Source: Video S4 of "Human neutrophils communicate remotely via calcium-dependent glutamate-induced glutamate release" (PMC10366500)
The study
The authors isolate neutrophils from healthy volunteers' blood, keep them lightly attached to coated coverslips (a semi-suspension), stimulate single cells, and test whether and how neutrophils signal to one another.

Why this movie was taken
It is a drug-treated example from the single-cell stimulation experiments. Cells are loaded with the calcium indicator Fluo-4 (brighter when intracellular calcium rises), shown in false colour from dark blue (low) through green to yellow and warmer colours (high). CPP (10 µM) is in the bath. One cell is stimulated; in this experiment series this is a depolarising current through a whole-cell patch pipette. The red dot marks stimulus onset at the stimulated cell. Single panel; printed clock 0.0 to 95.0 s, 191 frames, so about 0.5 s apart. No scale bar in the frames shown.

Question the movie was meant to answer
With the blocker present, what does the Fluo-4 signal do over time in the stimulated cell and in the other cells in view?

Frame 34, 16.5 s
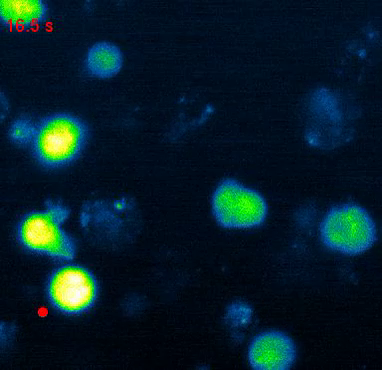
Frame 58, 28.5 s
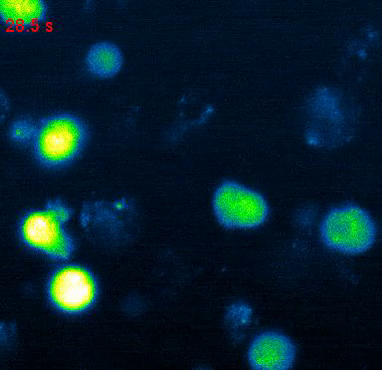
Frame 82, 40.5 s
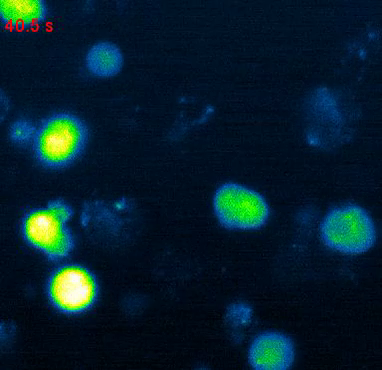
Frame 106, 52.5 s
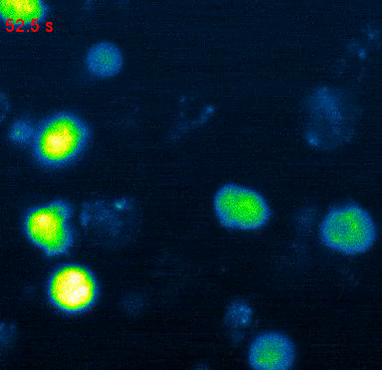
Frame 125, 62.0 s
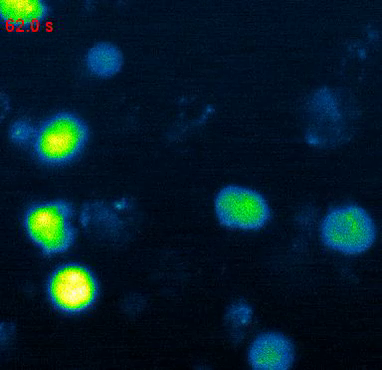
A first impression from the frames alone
A late probable calcium transient coincides with a body shift and precedes rounding up. The lobed cell brightens in its body and both lobes from about 24 s, peaks near 33 to 36 s and recovers by about 50 s. Over the same period its body shifts, and its lobes are then drawn in to leave a compact oval. The peak comes some 13 to 16 s after the stimulus marker disappears, when the round unstimulated cells are only fading. Neutrophils are known to make spontaneous transients during adhesion and migration, so this may be unrelated to the stimulus. It may also be a delayed signal that escapes the blocker, or calcium acting on contraction or de-adhesion. Thickening as lobes are withdrawn could add to the brightness, but the return to near baseline while the cell stays compact argues against thickness as the whole cause.

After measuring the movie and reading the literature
Late calcium bump while one neutrophil reshapes
With a glutamate-receptor blocker present, one of six measurable white blood cells, the nearest neighbour of the stimulated one, shows a modest, real brightness bump, probably calcium, while it is already moving and drawing in a lobe; one cell cannot show whether either causes the other.

Causation cannot be tested here: the movie has no volume dye, no baseline before the marker, no sham-patched field and no buffered cell. What can be said concerns one event in one cell. Of six whole cells, one, the stimulated cell's nearest neighbour, has a bump above 15% of its starting signal.

That bump is real. With false colour inverted, integrated signal peaks at 34 s, 25% above the start, against 1% frame noise. It stands about eleven baseline standard deviations above a local baseline, while three other cells show none. Area and signal rise together and the signal then falls as the cell compacts, so thickening alone is unlikely. Calcium remains an inference.

The first account needs narrowing. Signal was already higher by 20 s and steepens at 23 s. Recovery by 50 s holds only without correcting for fading. Two other cells have small bumps. The lower lobe is shortening and the body moving before the peak. But outline compaction depends on the threshold: a fixed one starts it near 19 s, while one scaled to brightness puts it after the peak, 0.914 to 0.965. The latter favours the first reader's order, and movement is also fastest after the peak. So 'before' holds for movement and lobe shortening, not firmly for rounding.

The marker is on from 0 to 20 s. The stimulated cell starts rising at 12-14 s, later than the neighbour's slow rise, which argues against simple relay. The 23 s steepening and the centre cell's coincident bump argue for it. This stays open.

In the other Fluo-4 movies transients are common: 16 of 18 cells in the control, after correcting an apparent gain change, and 6 of 7 with MCPG. None of these 22 compacts by 0.03 or more; most were already round, so the fair comparison is five initially lobed cells. None of the five meets the criterion, although all end slightly more compact. Neutrophils in transmitted light draw in lobes too.

The paper covers most of this: its Video S4 legend announces variable signals under CPP, Fig. 2E plots a small response, and its limitations admit spontaneous, unassignable discharges. Figures S1 and S2 do not show this cell. Calcium is already linked to neutrophil spreading and spontaneous oscillation is described in a neutrophil-like line. What remains new is one cell's timing: an ordinary event unless sham-patched fields with a ratio dye show otherwise.

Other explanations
1. Delayed signal that escapes the blocker (about 20%). For: nearest neighbour; steepening at 23 s; coincident centre-cell bump; Fig. 2E shows about 15%, not zero, under CPP. Against: 1 of 6 cells; signal already rising before the stimulated cell's; dual-patch lag was 70-140 ms. Untested: sham-patched field.

2. Calcium drives contraction or de-adhesion (overlaps with the origin question). For: fastest movement near 42 s, after the peak; relative-threshold compaction 0.914 to 0.965 after the peak. Against: tip shortening and motion begin before the peak; 0 of 22 transient cells in mmc4 and mmc6 compact by 0.03 or more, 0 of 5 among those lobed at the start. Untested: BAPTA.

3. Movement or retraction triggers calcium. For: fixed-threshold solidity changes at 18.8 s, before the 23 s steepening. Against: that onset is threshold-dependent, and signal was rising slowly earlier.

4. Thickness, focus or display only (about 5-10% as the whole cause). For: no co-loaded dye, shape is changing, palette scale approximate. Against: integrated signal and area rise together, then signal falls about a quarter in 15 s while the cell compacts; reference cells flat. The slow early rise and late plateau are less secure.

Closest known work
PMC10366500 (opened) is nearest: variable signals under CPP, spontaneous discharges and shape plasticity. Left as new: only the timing of one cell's bump against its own movement and lobe shortening.

PMC6471475 (opened, passages): a transient global calcium rise precedes and causes neutrophil spreading. Differs: spreading, not lobe withdrawal.

PMC12354650 (opened, passages): spontaneous oscillation in neutrophil-like HL60 cells; its introduction cites local calcium pulses coordinating lamellipodial retraction. Differs: cell line, and the bump here is cell-wide.

PMC11658764 (opened, my words found no match): calcium at adhesion clusters, from its abstract.

PMC9497066, PMC6481737, PMC5291781 (not opened, search openings): calcium flux in adherent neutrophils. PMC10431918, PMC3808352 (not opened, search openings): rear detachment or retraction.

Classic papers on transients in migrating adherent neutrophils are recalled only; two searches did not return them.

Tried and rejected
Lamp or focus change: three reference cells and two dim patches show no bump. Drift: small. Saturation hiding a later stimulated-cell peak: unsaturated outer rings give the same course. Palette artefact: two scalings and raw pixel counts agree. General transient-to-rounding rule: 0 of 22 at the 0.03 criterion; my earlier by-eye rounding in one mmc6 cell is not supported by measurement (0.923 to 0.926), though the burnt-in clock overlaps it. Caution on mmc4: its scale bar brightens from 31 to 68 units, suggesting a changing display gain (inference); a check divides by it, and its count of 16 of 18 depends on that correction.

